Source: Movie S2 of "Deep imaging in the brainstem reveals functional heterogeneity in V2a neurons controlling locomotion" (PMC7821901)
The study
The authors image V2a neurons (defined by Chx10 expression) in the gigantocellular reticular nucleus of adult male Chx10-Cre mice, using a GRIN lens and a head-mounted miniature microscope, and compare single-cell activity with behaviour.

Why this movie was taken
It is an example from the open-field sessions, a second behavioural context besides a motorized treadmill. Top: one mouse exploring a 62 × 68 cm arena, filmed from above; a red square marks stationary periods. Bottom left: one-photon ΔF/F movie in greyscale; V2a neurons express Cre-dependent GCaMP6s (signal rises with calcium); numbers give the positions of cells 1-4. Bottom right: calcium traces of cells 1-5, drawn over time; red vertical lines mark stops (onsets of immobility after a run). Calcium was acquired at 20 images per second; playback is at half the original speed. No clock or scale bar is visible in the first and last frames.

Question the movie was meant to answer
Does the activity of individual V2a neurons relate to locomotor stops during free exploration, and how does it compare between cells and between stops?

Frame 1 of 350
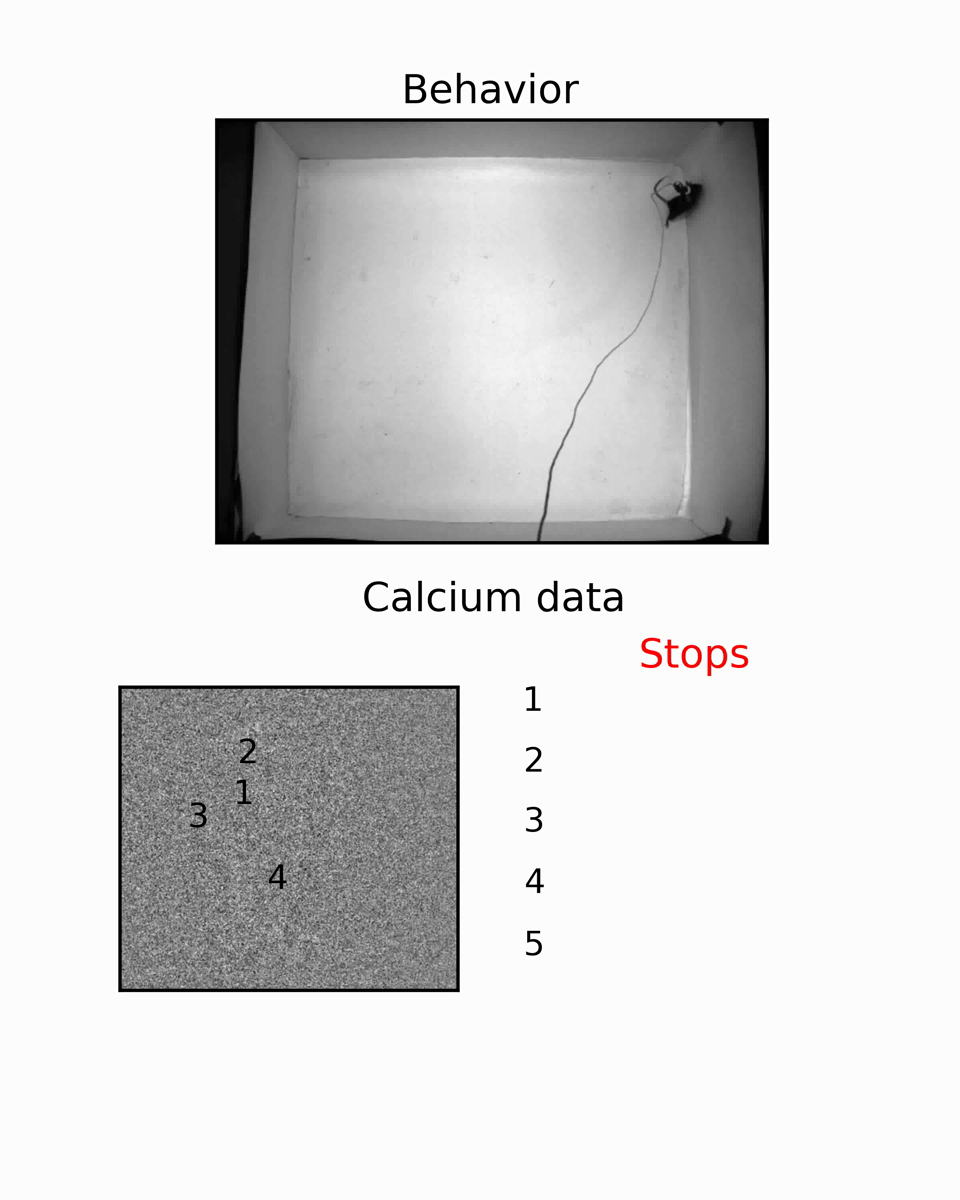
V2a neurons of the gigantocellular reticular nucleus are excitatory brainstem cells, many of which send axons to the spinal cord, where locomotor circuits generate the rhythm and pattern of stepping. In earlier optogenetic work, activating brainstem V2a neurons on both sides halted ongoing locomotion, probably by recruiting spinal inhibition, and other studies tied one-sided activity to turning (PMC8715053). Those experiments drove many cells at once; here the question is what individual cells do when the mouse chooses to stop. GCaMP6s reports spiking indirectly: calcium entering during a burst raises fluorescence within a few hundred milliseconds, and the signal outlasts the burst by a second or more, so a peak after a stop need not mean that firing began after it.

At the outset, the tethered mouse is in a corner, its body against the wall. No stop is being marked, but one frame cannot tell standing from walking, turning or sniffing. The V2a population looks quiet: ΔF/F is only grain, with no soma standing out at positions 1–4. That means no large calcium rise above baseline, not absence of firing, since sparse spikes could hide in the noise. No trace has been drawn yet, and cell 5 has no marked position.

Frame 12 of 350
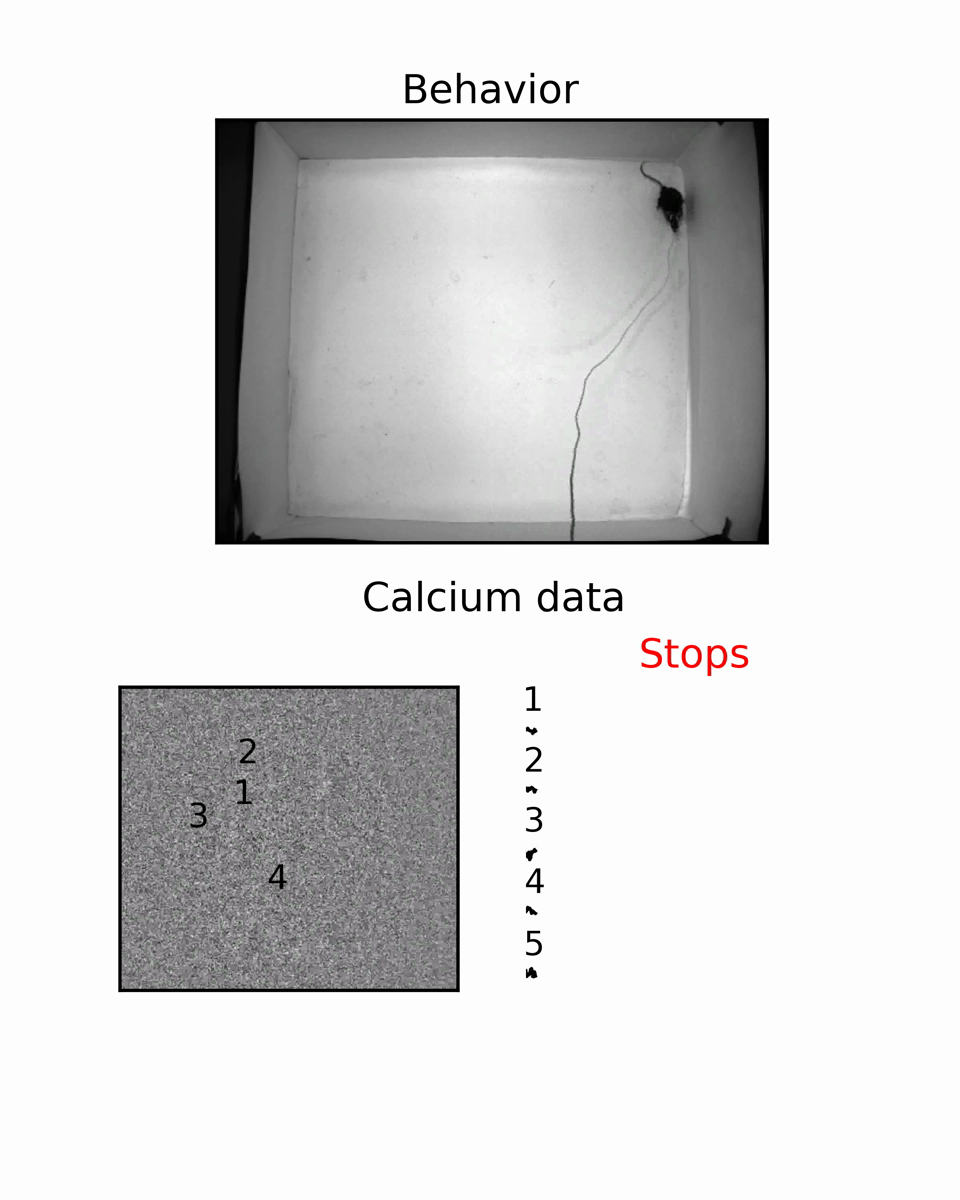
The mouse reorients in the corner without any large calcium rise in the V2a neurons being followed. Its body, bent at first against the wall, swings quickly round to the right and straightens until the head points along the side wall. The animal then stays almost in place, with little visible displacement. No stationary marker or stop line appears, so this pause is not scored as a stop, perhaps because no run is recorded before it.

The traces of cells 1–5 have begun, but their small wiggles are uncoordinated and too short to separate from baseline noise, and no soma emerges from the ΔF/F grain. In other work, V2a activity rises on the side toward which the mouse turns (PMC11001584). The weak response here may mean that these cells did not contribute to this turn, that they fired too sparsely for GCaMP6s to show it, or that the relevant cells lie elsewhere, including on the other side.

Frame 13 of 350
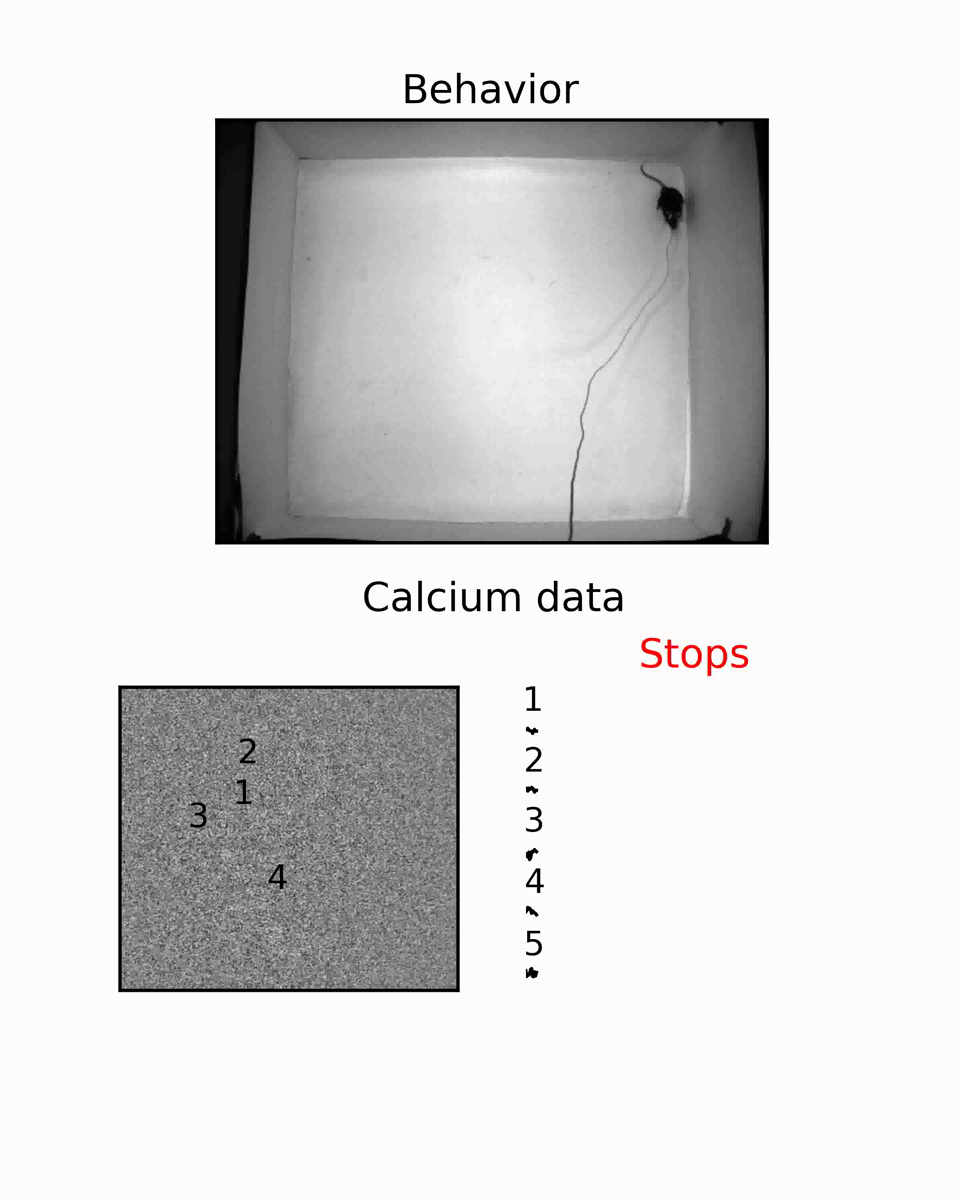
The V2a neurons and the mouse show no visible change over this single frame step. The animal keeps its place and posture beside the wall, head pointing along it, and no stop is scored. None of the five cells begins a calcium transient: their traces grow by only a sliver, and no soma at positions 1–4 rises above the ΔF/F grain, which reshuffles from frame to frame as noise does.

The interval is too brief to say much. GCaMP6s usually takes a few hundred milliseconds to reach its peak after a burst, so firing that had only just begun could still be invisible. A transient already under way would not have faded in so short a time, however, so the quiet in both frames argues against a strong burst in these cells in the moments just before. This stretch serves as baseline for judging later stops.

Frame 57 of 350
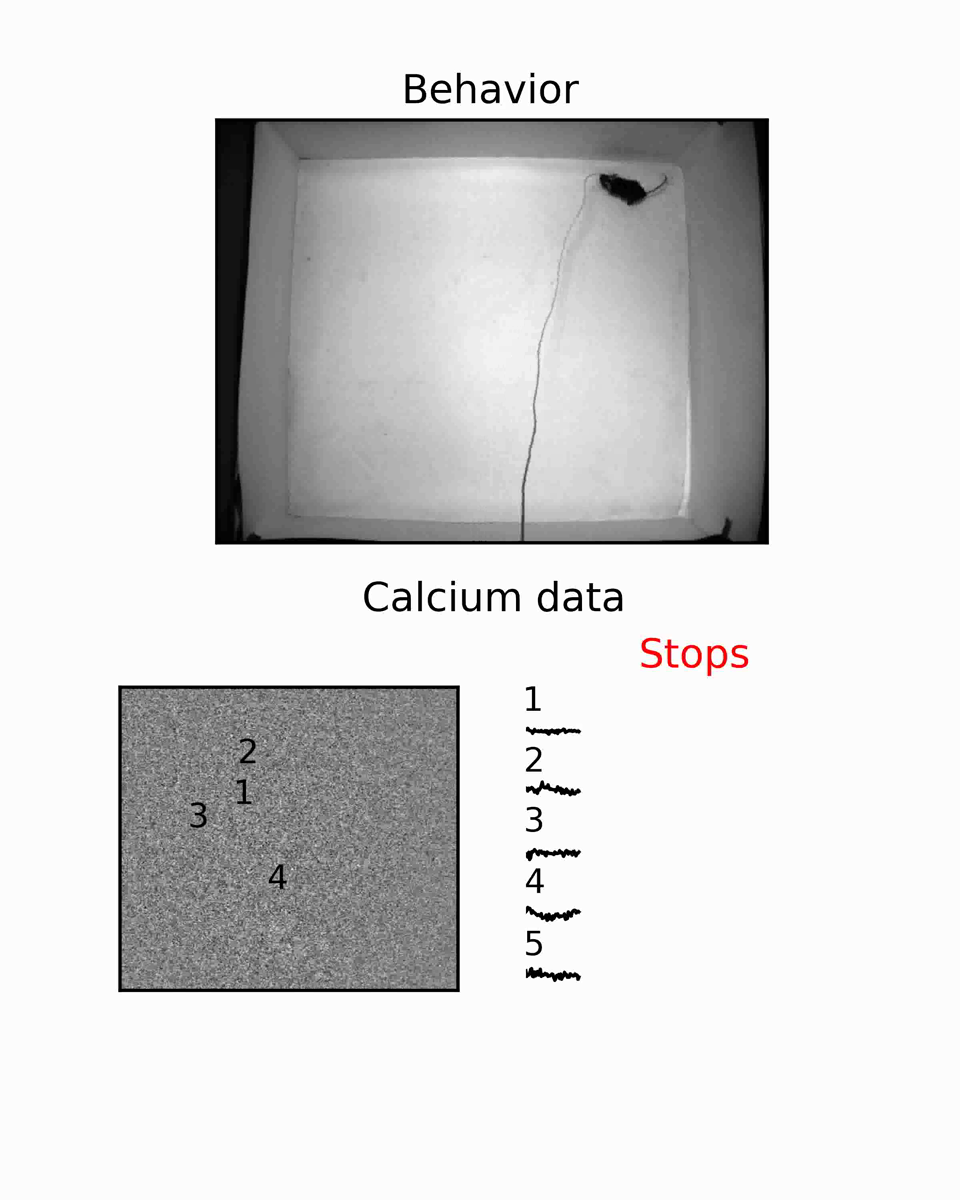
The mouse ends its pause, turns and sets off, while the followed V2a neurons stay near baseline. At first the animal holds its place beside the side wall. Its head and forebody then bend to the right and the trunk follows, until it faces along the adjoining wall and moves out of the corner by roughly a body length. Starting to walk probably draws on other excitatory brainstem cells: in other work, midbrain locomotor neurons acting through the lateral paragigantocellular nucleus can initiate locomotion.

Cells 1 and 3 stay nearly flat, cell 2 shows only a small early bump, and cell 4 dips slightly and recovers; none makes a clear transient. So neither the turn nor the departure needed a large calcium rise in these cells, though the imaged side is not given and weak firing could be missed. Quiet during walking onset would suit a stop-related role but does not test it, because no stop has yet been scored.

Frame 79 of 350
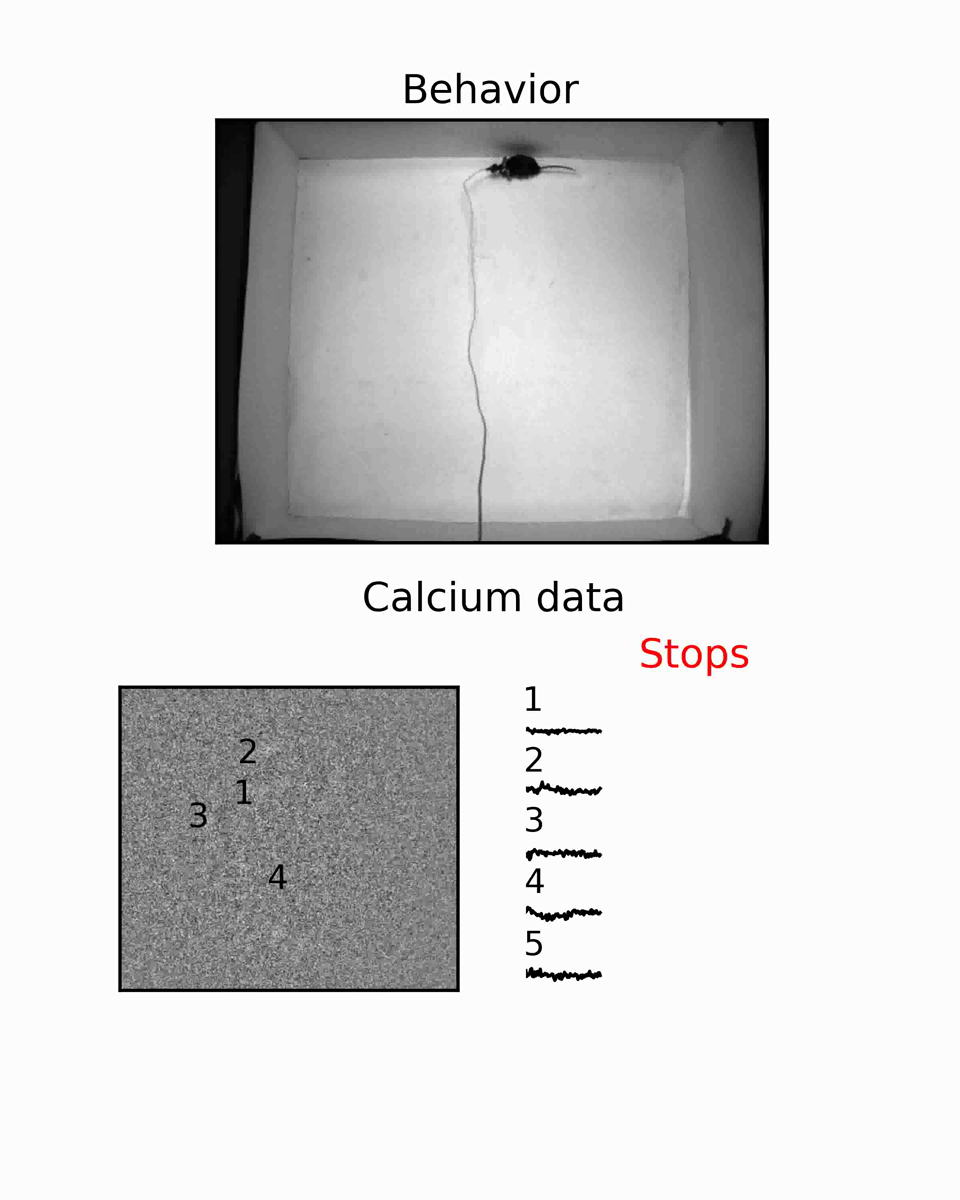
The mouse walks along the wall and then brakes hard, while the followed V2a neurons stay near baseline. The animal angles in to the wall, aligns its body with it and advances by more than two trunk lengths. It slows briefly, speeds up to its fastest so far, then loses almost all forward speed within about five frames. Wall-following is typical of mice in open arenas, where whisker contact and avoidance of exposed space probably guide the path.

None of the traces of cells 1–5 shows a clear transient; cell 4 has settled back from its shallow dip, and cell 2 ticks up in its last points by no more than its earlier wander. Stepping therefore continues without large calcium rises in these cells, as expected if spinal circuits and other descending neurons sustain it, though low tonic firing could go undetected.

By the end the animal is almost still, with the trunk compact and the head held forward. No stop is scored yet. Because GCaMP6s lags spiking, a burst fired during this abrupt braking might only now be about to show.

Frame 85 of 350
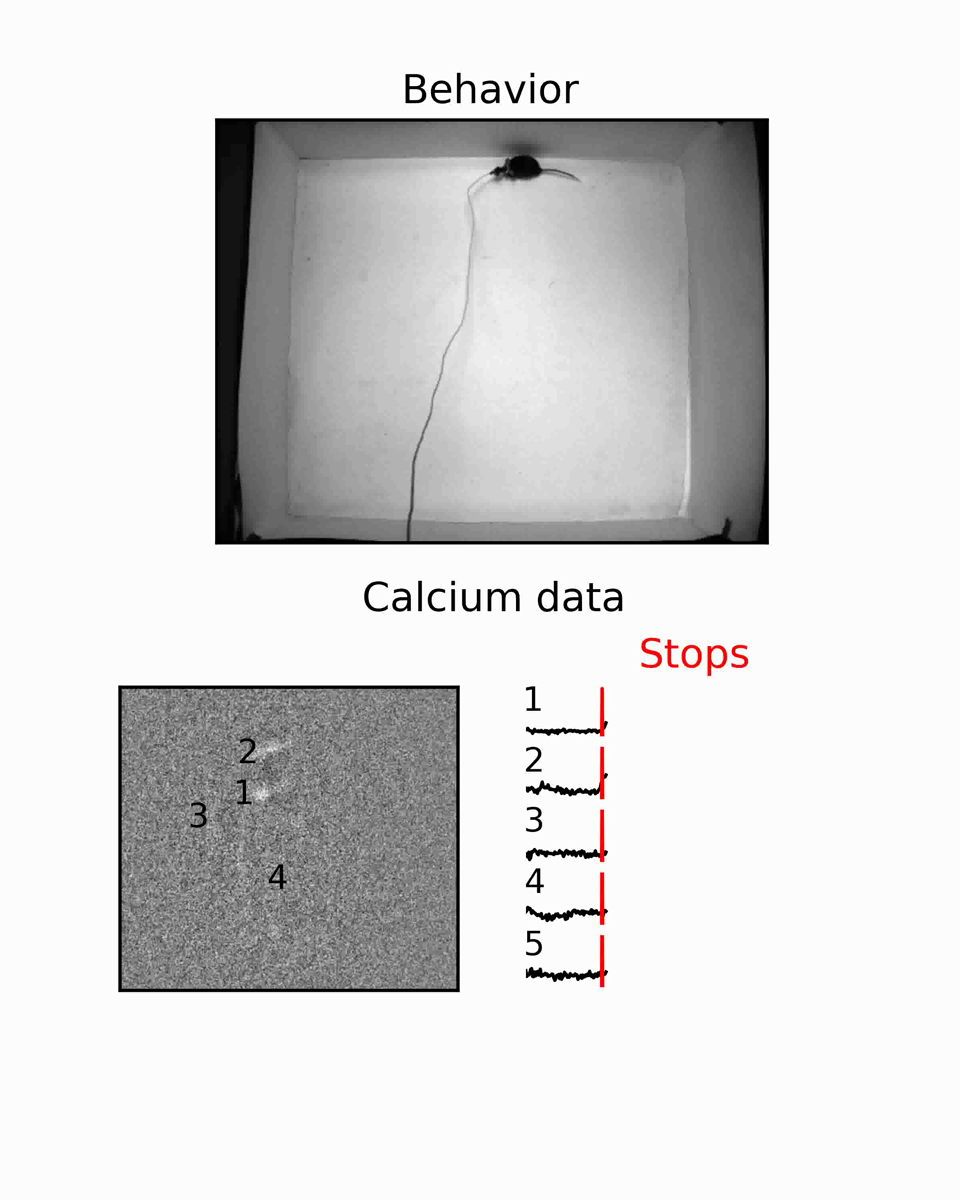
The walk ends in the first scored stop, and V2a neurons 2 and 1 start a calcium rise around it while cells 3–5 stay near baseline. The abrupt slowing noted earlier was therefore braking: the mouse holds its place along the wall and is marked stationary. A patch beside label 2 emerges from the ΔF/F grain at the stop, one beside label 1 follows about three frames later, and both traces turn upward around the stop line.

After their quiet during turning and walking, this timing fits a stop-related burst in a subset of V2a cells, which could recruit spinal inhibition to halt stepping. Because GCaMP6s lags spiking, firing, in cell 2 at least, probably began during the braking just before the scored onset, but the order of firing and braking cannot be resolved. Selectivity among cells argues against a whole-field motion artefact.

The stationary marker has already gone although the mouse is still motionless, so it flags the onset of the stop rather than its whole duration. Calcium keeps rising while head and trunk are still, so ongoing head movement is not driving it. A posture adopted during braking could still matter, and one stop cannot separate these.

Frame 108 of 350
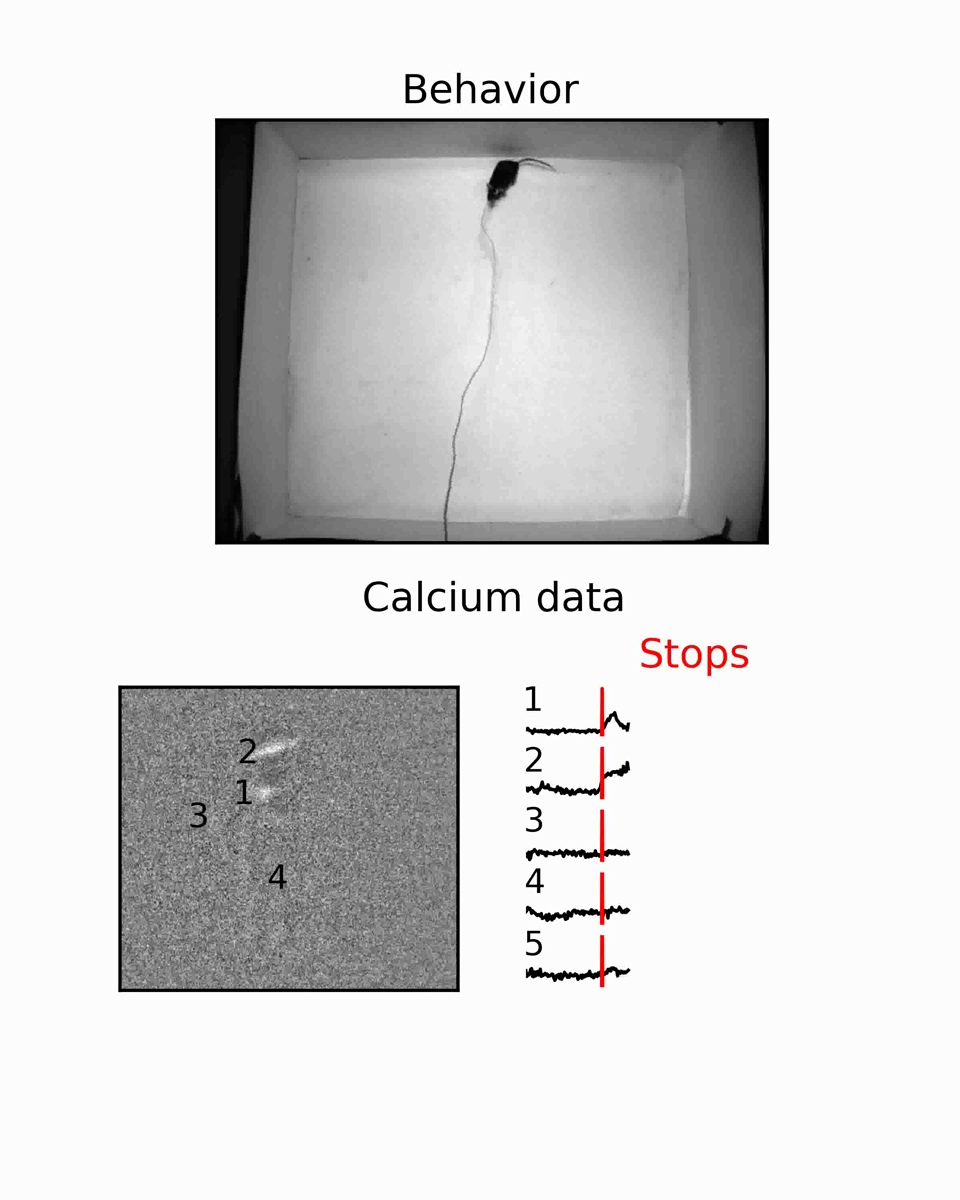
V2a neurons 1 and 2, which both became active around the stop, now separate. Cell 1 gives a brief transient that climbs while the mouse is still and falls almost to baseline as it begins to move, with a slight upturn at the end. Cell 2 holds its rise and then climbs further. Cell 5 shows a small bump, and cells 3 and 4 stay nearly flat.

Meanwhile the mouse, after holding still, pivots left: its head leaves the wall first, then the trunk swings until it faces the open arena, moving by about half a trunk length before slowing again. Cell 1's time course fits a short burst tied to halting, and its fall through the pivot shows that this turn does not excite it. Cell 2 may have kept firing or burst again, perhaps in relation to the turn, since one-sided V2a activity biases turning in other work. Slow GCaMP6s decay alone would not explain its late climb, though brain motion during the head swing might contribute. Comparing later stops with and without turns would help separate these roles.

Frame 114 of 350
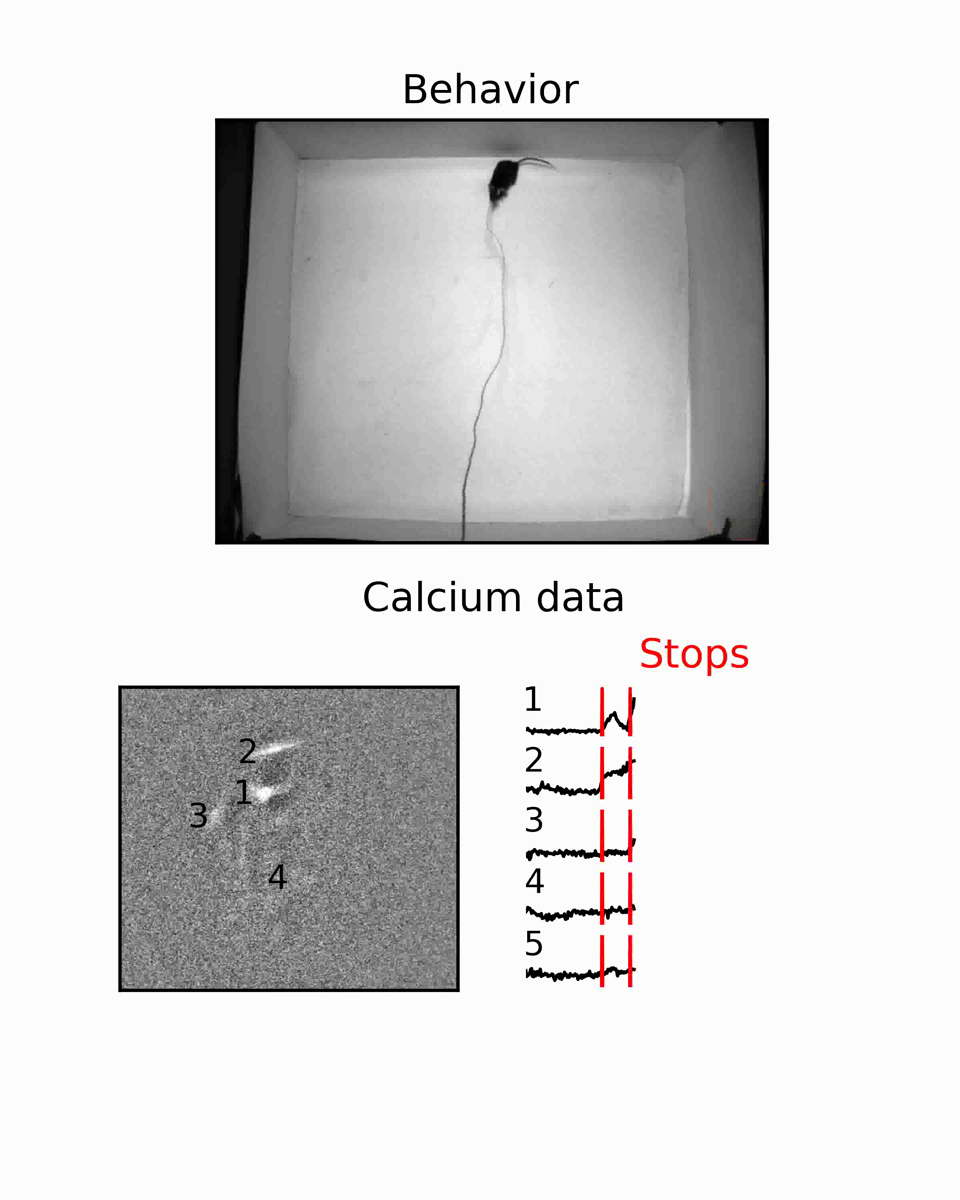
V2a neuron 1 fires a second, stronger burst as the pivot ends in another scored stop, and cell 3 now joins it. The mouse holds its place facing the open arena, almost motionless, and the stationary marker flags the stop's onset. Cell 1's slight upturn, already present just before the marker, steepens and passes its first peak, so its firing probably began during the final deceleration. Cell 3, silent at the first stop, turns upward with a new patch beside its label. Cell 2 climbs further from its raised level, while cells 4 and 5 change little.

Recruitment thus differs between stops, even for cells that respond repeatedly. The rise with the body nearly still weakens a purely turn-related reading for cell 1, but the preceding pivot may still contribute. The dark flanks beside the bright patches deepen in step with them, as spatial filtering of the ΔF/F movie would produce, so they are not evidence of tissue movement.

